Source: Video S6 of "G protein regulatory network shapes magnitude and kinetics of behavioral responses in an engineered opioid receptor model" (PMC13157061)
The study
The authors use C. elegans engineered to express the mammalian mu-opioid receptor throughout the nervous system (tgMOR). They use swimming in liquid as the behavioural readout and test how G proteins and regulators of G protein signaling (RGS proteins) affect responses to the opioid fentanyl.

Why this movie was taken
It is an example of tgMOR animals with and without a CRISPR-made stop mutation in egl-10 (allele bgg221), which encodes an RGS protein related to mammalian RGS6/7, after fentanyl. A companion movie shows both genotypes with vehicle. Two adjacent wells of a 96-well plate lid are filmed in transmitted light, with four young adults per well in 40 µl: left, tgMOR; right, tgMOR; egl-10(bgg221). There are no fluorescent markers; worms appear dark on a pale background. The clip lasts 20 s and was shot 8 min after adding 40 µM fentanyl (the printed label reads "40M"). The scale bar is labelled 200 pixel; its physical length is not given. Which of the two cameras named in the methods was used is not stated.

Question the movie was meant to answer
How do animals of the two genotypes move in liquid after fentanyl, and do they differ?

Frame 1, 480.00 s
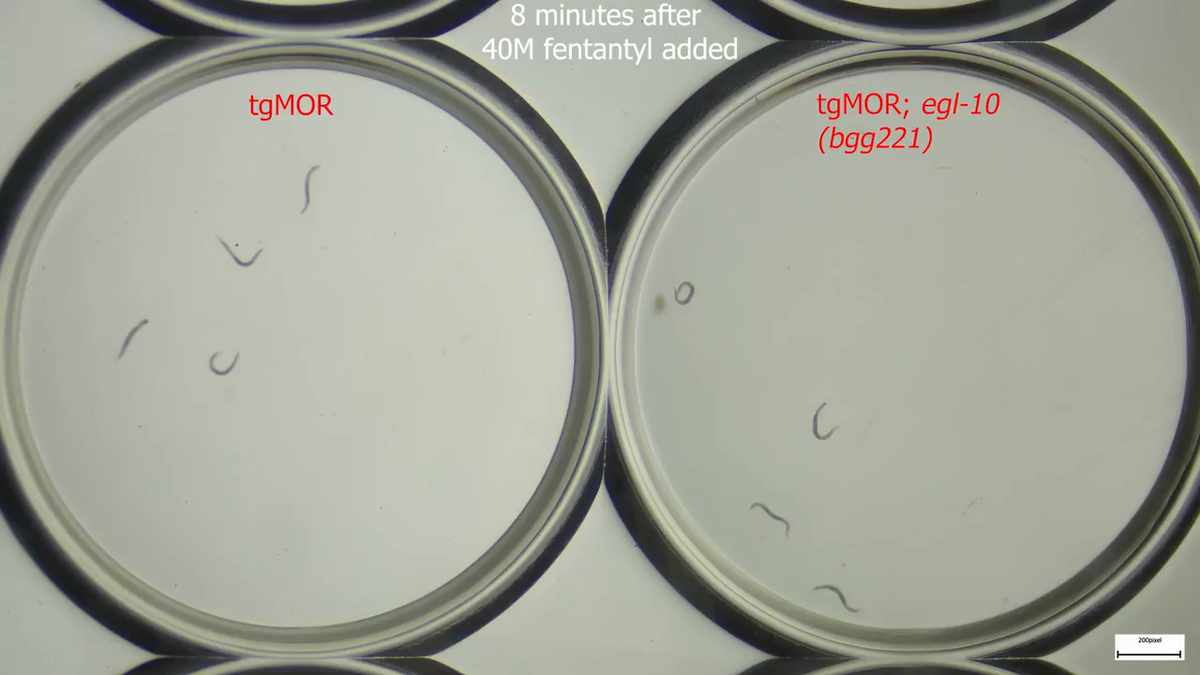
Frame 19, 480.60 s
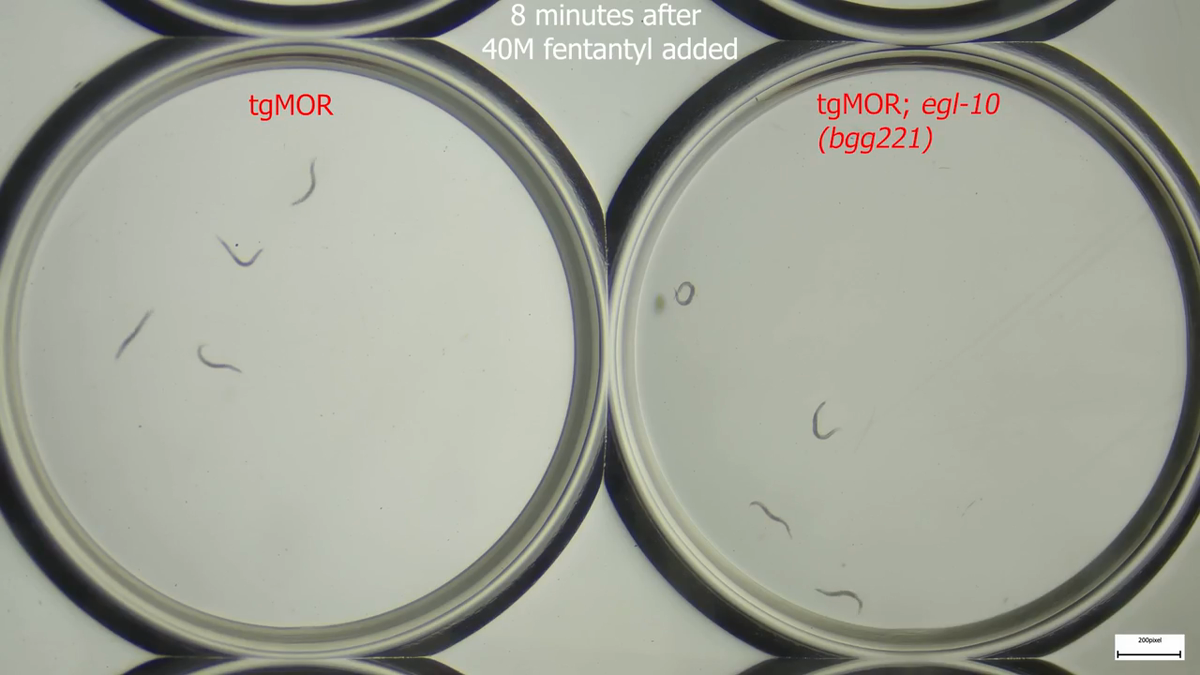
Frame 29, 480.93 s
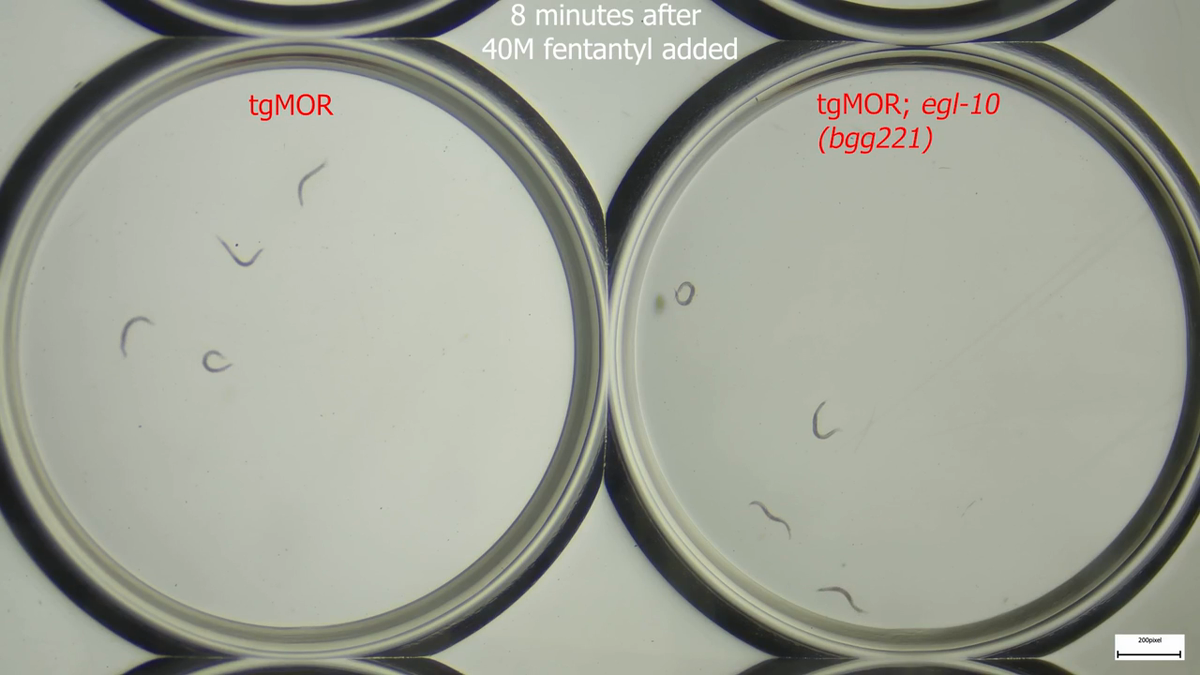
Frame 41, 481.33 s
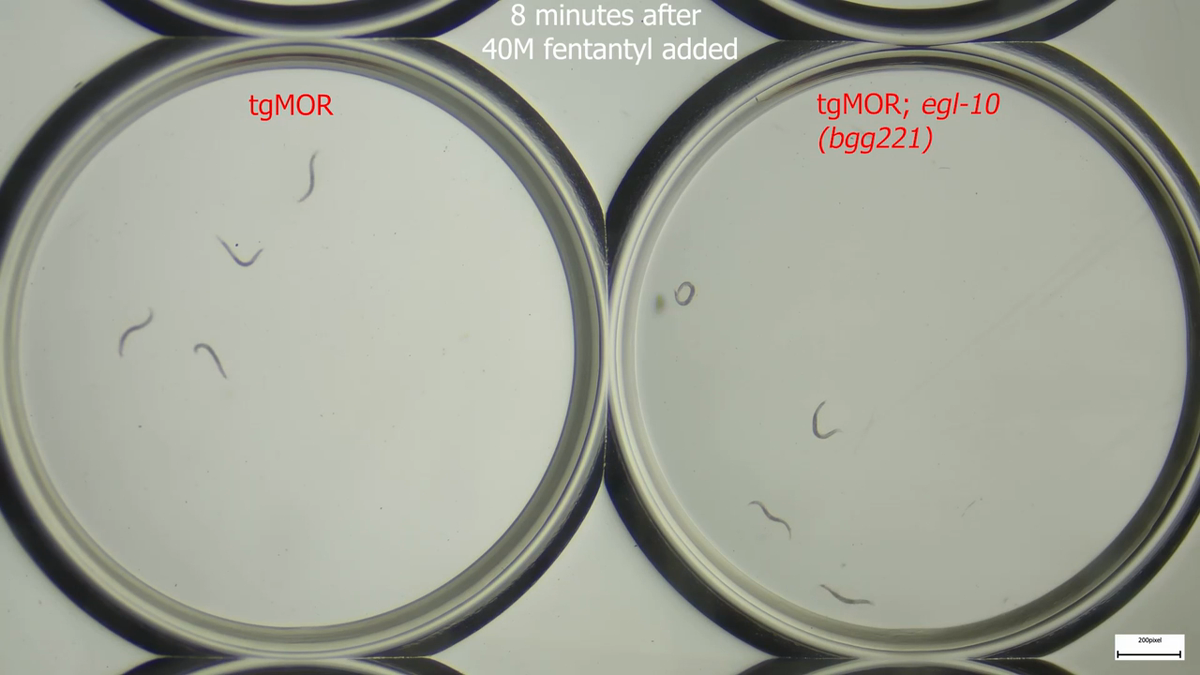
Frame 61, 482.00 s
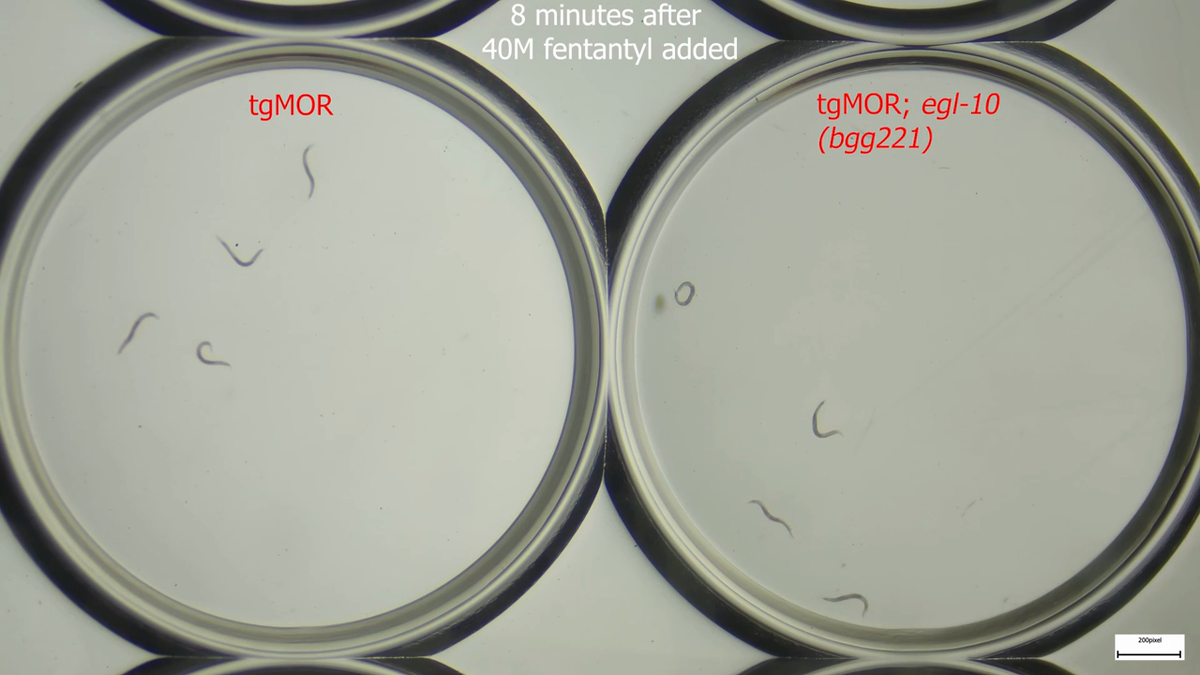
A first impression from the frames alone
Two non-swimming egl-10 mutants make ordered head-to-tail bends at roughly one-twentieth of swimming speed. Seen: the ring's probable head end peels outward from about 483 s. The counter-bend moves rearward through 490 s, the head curls back from about 491 s, and it uncurls again from about 496.3 s. The C goes through a similar sequence. Known: at low Reynolds number, net displacement per cycle depends on the shape sequence and hardly on its speed. A true travelling wave should therefore move these animals about as far per cycle as a swim stroke does, so my remark that the pace itself cannot propel them was too strong. Inference: fentanyl without EGL-10 may slow a preserved bending pattern rather than switch it off. Alternatively, only the head may be driven while the rest relaxes passively or follows.

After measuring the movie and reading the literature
Near-immobile opioid-treated worms make slow front-half waves
Two of four EGL-10-lacking worms filmed after fentanyl barely move yet still send bends backward from the head, in one case about twenty times more slowly than swimmers, but these bends weaken towards the rear; whether the missing protein or the drug dose matters is untested.

Worms given fentanyl slow down, and worms lacking the G-protein brake EGL-10 slow more. The paper measures this as centroid speed. Are two nearly stationary egl-10 animals really still?

First, what could not be tested: muscle activity, longer recordings, and a fair comparison with slowed EGL-10-intact animals at 40 uM. The one nearly still tgMOR animal in this clip shows no wave.

The two animals are not still. I traced midlines and plotted curvature along the body against time, assigning head and tail from the four swimmers in the same clip. In 2 of 4 egl-10 animals bends begin at the head and, overall, move rearward: a direction index of 0.80 and 0.88, against 0.69-0.85 in swimmers and 0.08 in the still animal. In the C-shaped animal one reversal of curvature passes from 16% to 49% of body length between 1.4 and 8.5 s. Its shape recurs after 14.7 s, against 0.73 s for a swimmer, so 'one-twentieth' holds for this animal.

The order is imperfect. The C-shaped animal's next front sweeps a quarter of the body in about half a second, almost simultaneously, and the ring's first front is out of order near its head.

The 'swim preserved but slowed' reading is weakened. Bending falls off toward the rear more than in swimmers in both animals, and the rear 40% of the C-shaped one is near the measurement floor. Its wavelength is about 0.6-1 body lengths, against 1.3-1.9 for the swimmer, nearer the known crawling pattern. The hydrodynamic expectation passes one weak test: 0.104 body lengths per recurrence versus 0.105. Other swimmers range from 0.02 to 0.12, so this could be chance.

Slow bending is not confined to the mutant: 3 of 3 trackable tgMOR animals in Movie S4 and the single animal in Movie S2, all at 80 uM, bend slowly, but with less order (0.25-0.60). Thus a role for EGL-10 is neither shown nor excluded. None of 6 tracked vehicle animals kept up such a wave, though one egl-10 animal slowed and partly reversed for about 5 s and another coiled.

Seen: slow, mostly head-first, mainly anterior bending in two animals. Untested: cause, active drive, floor contact. The paper's Fig. 3D stills include these animals, but I found no account of the waves in what I read. Slow head rhythms separated from the rear are known, so this is a new setting for a known behaviour, resting on two animals and about one cycle each.

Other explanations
1) Swim pattern preserved and only slowed along the whole body (reader's first inference): about 0.1. For: direction index 0.80 and 0.88, C displacement per recurrence equals L1's. Against: stronger rear decline in 2 of 2, shorter wavelength in 1 of 1 measured. 
2) Head driven, the rest follows or relaxes passively: about 0.2. For: amplitude falls from the head, rear index 0.27-0.29, one nearly simultaneous front in C. Against: C's first front takes 7 s over a third of the body. No muscle recording. 
3) Crawl-like gait from floor contact: about 0.2, may overlap with the main explanation. For: slow, short waves. Contact is not visible, so untested. 
4) Specific to loss of EGL-10: about 0.2. For: 2 of 4 mutants versus 0 of 4 tgMOR at 40 uM, and higher order than any tgMOR at 80 uM. Against: 4 of 4 tgMOR animals traced at 80 uM still bend slowly; n is tiny and most tgMOR here were swimming. 
5) Ordinary pausing or slow reversal, also seen for about 5 s in vehicle: about 0.07. Against: here it lasts the whole 20 s. 
6) Artefact, drift or wrong head assignment: under 0.03 (flat L2 in the same clip, polarity from 4 swimmers). 
Rivals 3 and 4 overlap with the main explanation, so the numbers need not sum to 1.

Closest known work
Nearest opened: PMC5780042 (Fouad 2018, passages). Same: head rhythm separable from the rear, slow head oscillation after strong decoupling, very slow head undulation after nerve-cord cuts. Differs: lesions or optogenetics, no opioid. 
PMC4277086 (2015, passages): swimming waves long and fast, crawling or viscous-medium waves short and slow. Same: slow goes with short. Differs: driven by mechanical load. 
PMC13157061 (source, passages): same animals, speed only. 
Openings only, not read: PMC4415803, PMC6513266, PMC3357403. 
Left as new: the description, in 2 animals, of slow anterior head-first bending in fentanyl-treated tgMOR; egl-10 worms that the paper scores by speed alone. The literature search was limited to openly licensed papers.

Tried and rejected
I first took the faint tapered end for the tail, which would have reversed the waves; the swimmers refuted it. A curvature sign flip in the ring at about 16 s was a tracker head/tail swap after the loop gap and was corrected by hand. The fourth animal and v_egl3 first locked onto the rim and were retracked; v_egl3's direction index of -0.82 came from 32 bad-track frames with unassigned polarity and was discarded. Three crops missed parts of animals and were redone. The coiled tgMOR animal of Movie S4 failed to track. Lag correlations gave mixed signs in slow animals, so I relied on zero-crossings and the direction index, and report where those disagree. Ring displacement was discarded. My earlier statement that tgMOR at 80 uM reaches the same state was too strong and is withdrawn.

